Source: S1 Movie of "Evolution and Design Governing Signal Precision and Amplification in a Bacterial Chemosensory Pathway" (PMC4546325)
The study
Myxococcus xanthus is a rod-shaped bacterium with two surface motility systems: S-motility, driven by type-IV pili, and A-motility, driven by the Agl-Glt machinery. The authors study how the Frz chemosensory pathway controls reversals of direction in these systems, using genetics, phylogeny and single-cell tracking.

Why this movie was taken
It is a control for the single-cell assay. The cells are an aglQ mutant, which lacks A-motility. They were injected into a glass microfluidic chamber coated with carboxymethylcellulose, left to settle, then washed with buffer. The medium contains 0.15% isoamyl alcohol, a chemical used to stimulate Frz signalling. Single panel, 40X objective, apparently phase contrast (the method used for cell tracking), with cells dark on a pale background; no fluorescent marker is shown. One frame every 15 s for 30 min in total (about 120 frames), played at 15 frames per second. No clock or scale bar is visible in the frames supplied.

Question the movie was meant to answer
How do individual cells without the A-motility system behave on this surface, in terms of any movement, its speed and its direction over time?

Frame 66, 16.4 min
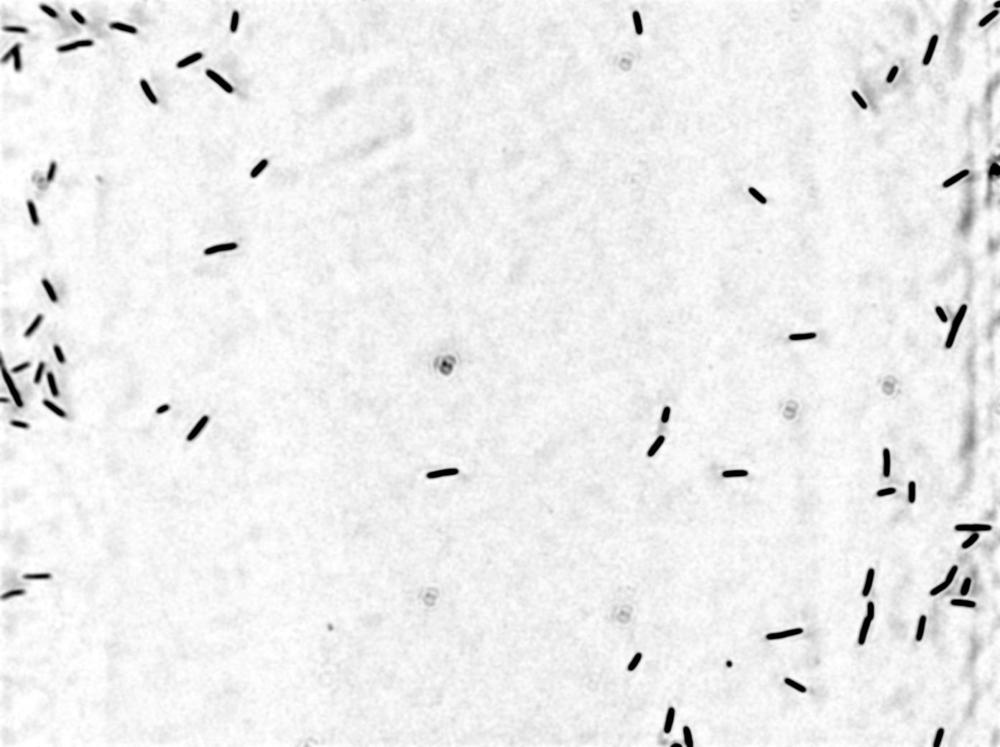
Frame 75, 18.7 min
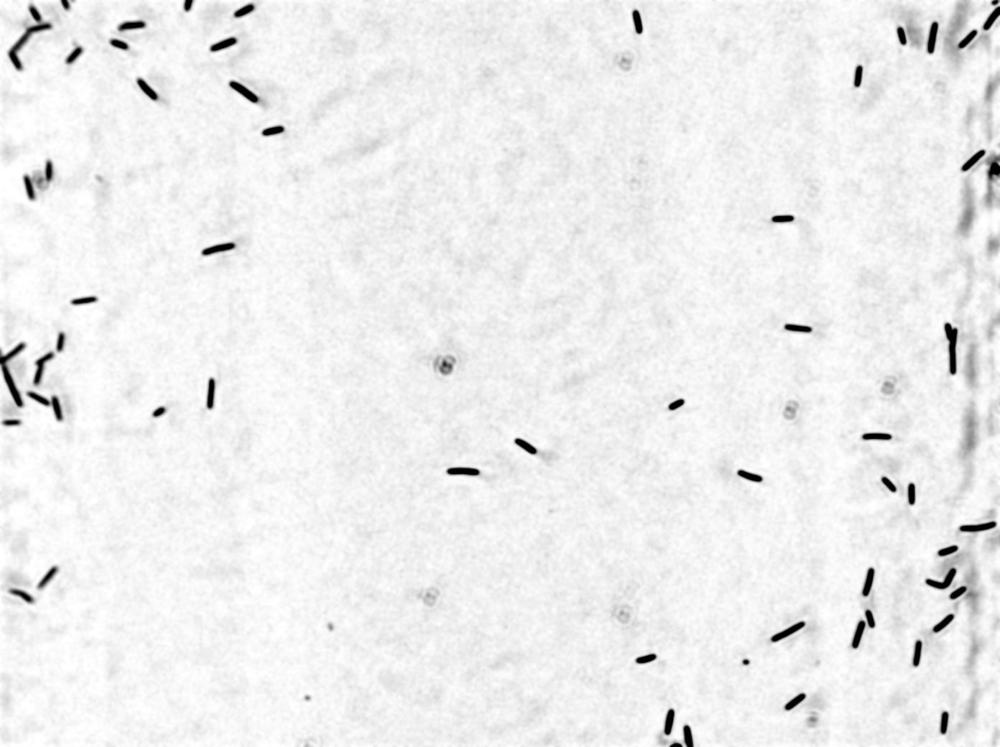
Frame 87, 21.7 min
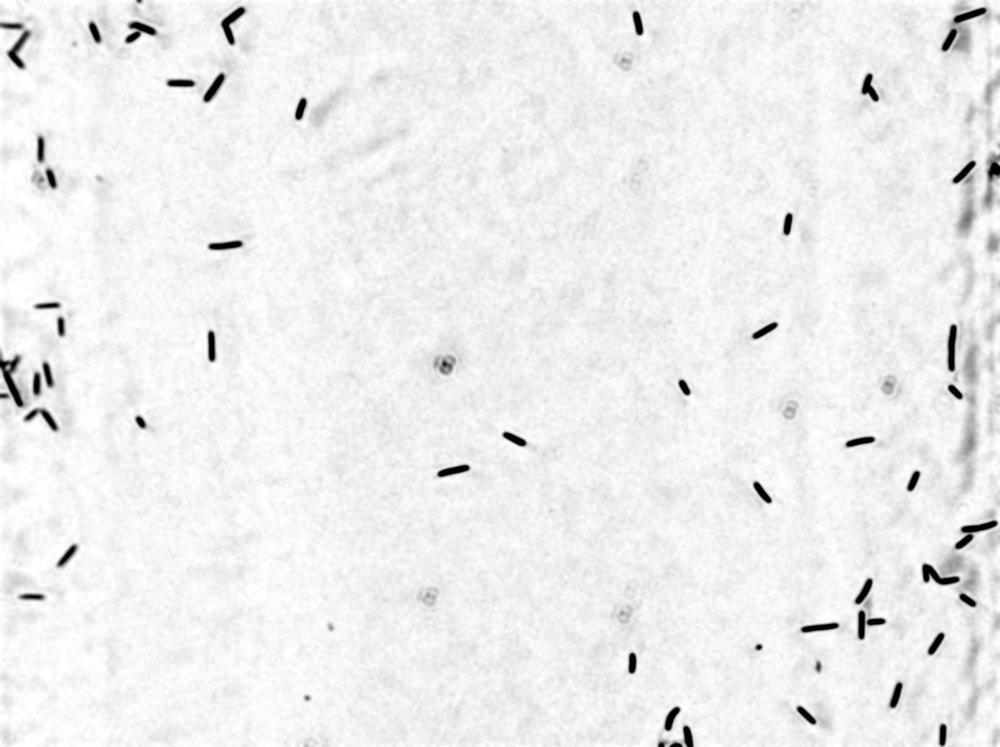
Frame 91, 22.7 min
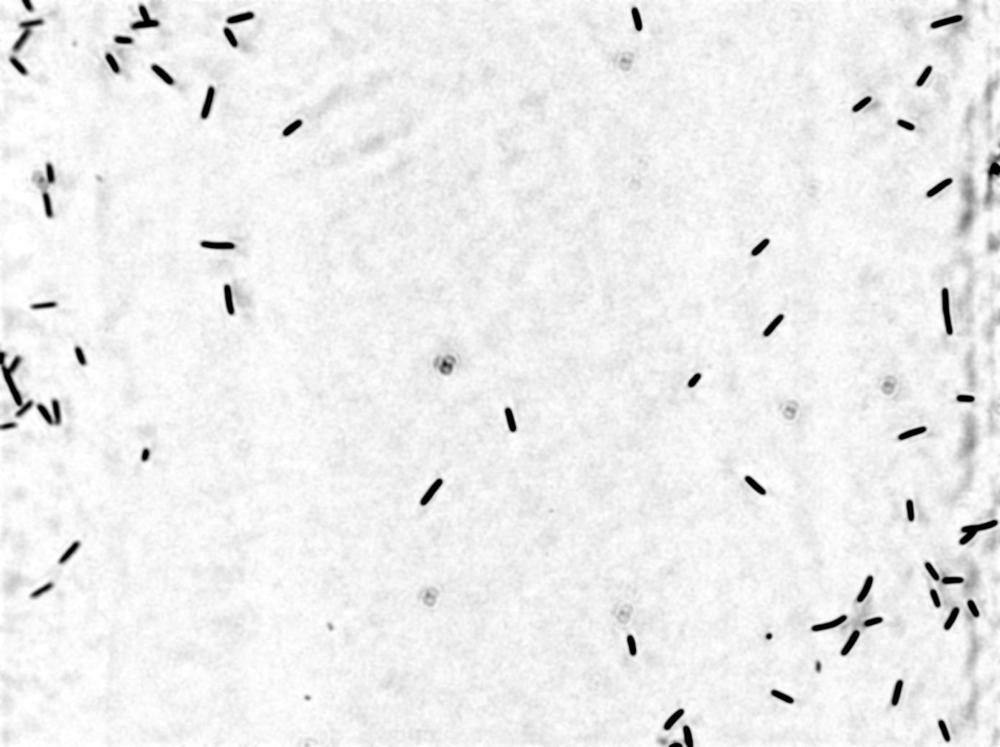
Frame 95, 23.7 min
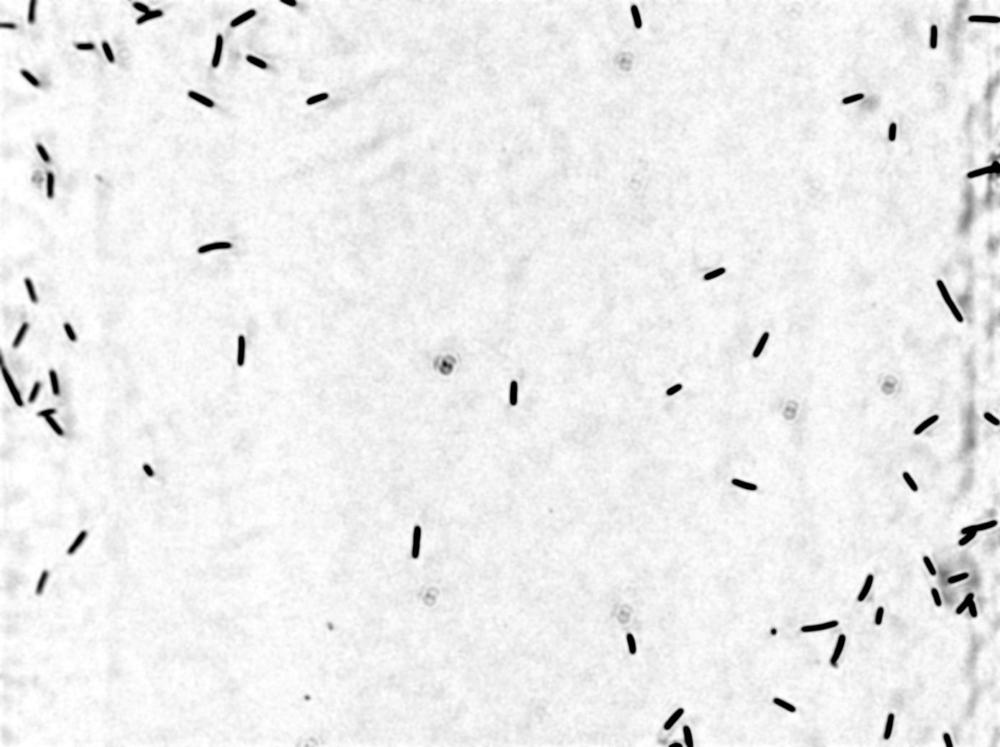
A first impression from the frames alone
Two long-stalled cells start moving soon after a neighbour visits. The very long cell barely moves until a short cell makes a Y-shaped contact by 15.4 min and lies along it until about 21 min. It slides away soon after that cell leaves, from about 22.2 min. The left-hand long rod is nearly still until another cell comes close to it around 22.2-22.9 min; it then bends and advances by 24.7 min. It is known that matrix on neighbouring cells can stimulate pilus retraction, and that Myxococcus cells exchange outer-membrane material on contact. Pulling free by the neighbour, or triggering of a stalled cell, is my inference. Only two cases support it, and many stalled cells also have neighbours.

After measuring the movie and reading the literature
Stalled cells restarting after visits: probably coincidence
Two long, mostly still bacteria did start moving after another cell came near, but both also moved with no cell close by, and in this movie only 4 of 15 fresh visits to a stalled cell were followed by movement within 2 minutes, about the rate seen without a visit.

The reader proposed that two long-stalled Myxococcus cells were set moving by a visiting neighbour. The deciding experiments, mutant mixes and pilus imaging, cannot be done from these movies, so no cause is tested here. What can be counted does not support the idea: in this movie 4 of 15 fresh arrivals at a stalled cell were followed by movement within two minutes (27%), against 23% of stalled moments without a neighbour.

The long cell by the right wall really is visited from frame 60, with touching or near touching until frame 86, and its first sustained run starts as that cell leaves. It was not inert before. It shifted over frames 1-10 and again at frames 37-42 with no cell within 42 px, and it turned about 25 degrees during the contact. The run goes briefly towards the departing neighbour, then much further the opposite way, which does not fit simple towing. Later, faster runs happen with no cell within 58 px.

The left rod is weaker still. Its visitor never touches it: the smallest gap is 26 px, about 0.7 of a cell length, at frame 90, when the rod is motionless. It starts bending at frame 94, with the visitor 80 px away. It had moved several times earlier, so 'nearly still until another cell comes close' is incorrect.

Some measurements lean the other way. In this movie 29 of 50 starts had a neighbour within 10 px in the previous two minutes, although only about a third of stalled time did. The start rate is 1.72 times higher near neighbours, with an interval of 0.83-3.21. Comparing each cell with itself gives p=0.05 at 10 px, but 0.01 to 0.75 across settings, and one cell, the long one, carries part of it. The romR movie is similar and not significant; wild type points the other way but has too little power.

The simplest account, inferred rather than shown, is intermittent pilus-driven movement. The source paper shows bursts and pauses in an example trace and separates stick-slip motion from reversals. Its figures from this chamber plot reversals, not restarts. The nearest opened paper shows cells without exopolysaccharide jerking towards granules within pilus reach, a different situation.

A weak effect of lasting proximity, or a mechanical nudge to the long cell, remains possible. Two visits triggering two starts is not supported.

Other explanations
1) Contact or departure triggers a stalled cell (signal, exopolysaccharide-stimulated retraction or membrane exchange): about 10%. For: timing in the long cell; 29 of 50 aglQ starts near a neighbour; ratios 1.72 (aglQ) and 1.85 (romR). Against: both intervals include 1; 4 of 15 arrivals matches the no-visit rate; within-cell tests depend on settings; the left rod is uncontacted.
2) Mechanical disturbance of the long cell only (turned or loosened by the touching cell): about 12%, 1 cell. For: axis turns about 25 deg during contact, first 9 px of motion towards the leaving cell. Against: most of the run is the opposite way, and similar or faster runs occur later alone.
3) Pilus reach without body contact (left rod): about 3%, 1 cell. For: it shifts at frames 86-88 as the gap falls from 98 to 62 px. Against: it is still at closest approach; its later run is down-left while the visitor recedes down-right.
4) Segmentation, drift or repeated-frame artefact: rejected for the two named cells. Identity swaps near contact could inflate the near-neighbour start counts. Chamber flow was not measured.

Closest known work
PMC3016331 (passages opened), nearest: isolated cells move by TFP in methylcellulose, and EPS- cells within pilus length of chitosan granules jerk towards them. Same: a nearby polysaccharide source can provoke pilus-driven movement. Differs: granules and EPS- cells, not neighbouring cells restarting a stalled cell.
PMC4731782 (passages opened): single-cell TFP movement in methylcellulose, 'without the complicating mutual influence of neighboring cells'; no contact-triggered starts in the passages read.
PMC4488436 (passages opened): contact-dependent CglC transfer restores gliding; cites Tgl transfer restoring pilus motility. Differs: here all cells carry the same mutation.
PMC8651087 (passages opened): sustained TraAB contacts suppress reversals in A+S- cells; reversal, not restart.
PMC3721248 (abstract opening in search only): outer-membrane transfer on transient contact.
Left as new: nothing established; only the untested idea that neighbours restart stalled cells on carboxymethylcellulose.

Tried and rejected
First WT tracking found 2-6 cells because the threshold was too strict; corrected in a check, still underpowered. Arrival and departure tests: aglQ ratios 2.23 (CI 0.55-5.49) and 1.46 (CI 0.54-3.84), romR 1.61 and 2.04, all intervals spanning 1; WT low or zero on 23-43 frames at 10 px. At 25 px aglQ and WT had ratios below 1, romR 1.29. Eight settings and removal of the long cell: aglQ effect unstable. Event-level counts agree with no clear effect of a fresh visit, but starts are over-represented near neighbours in aglQ and romR. A search for dragging of immobile twitching cells returned nothing relevant. No correction for multiple settings.

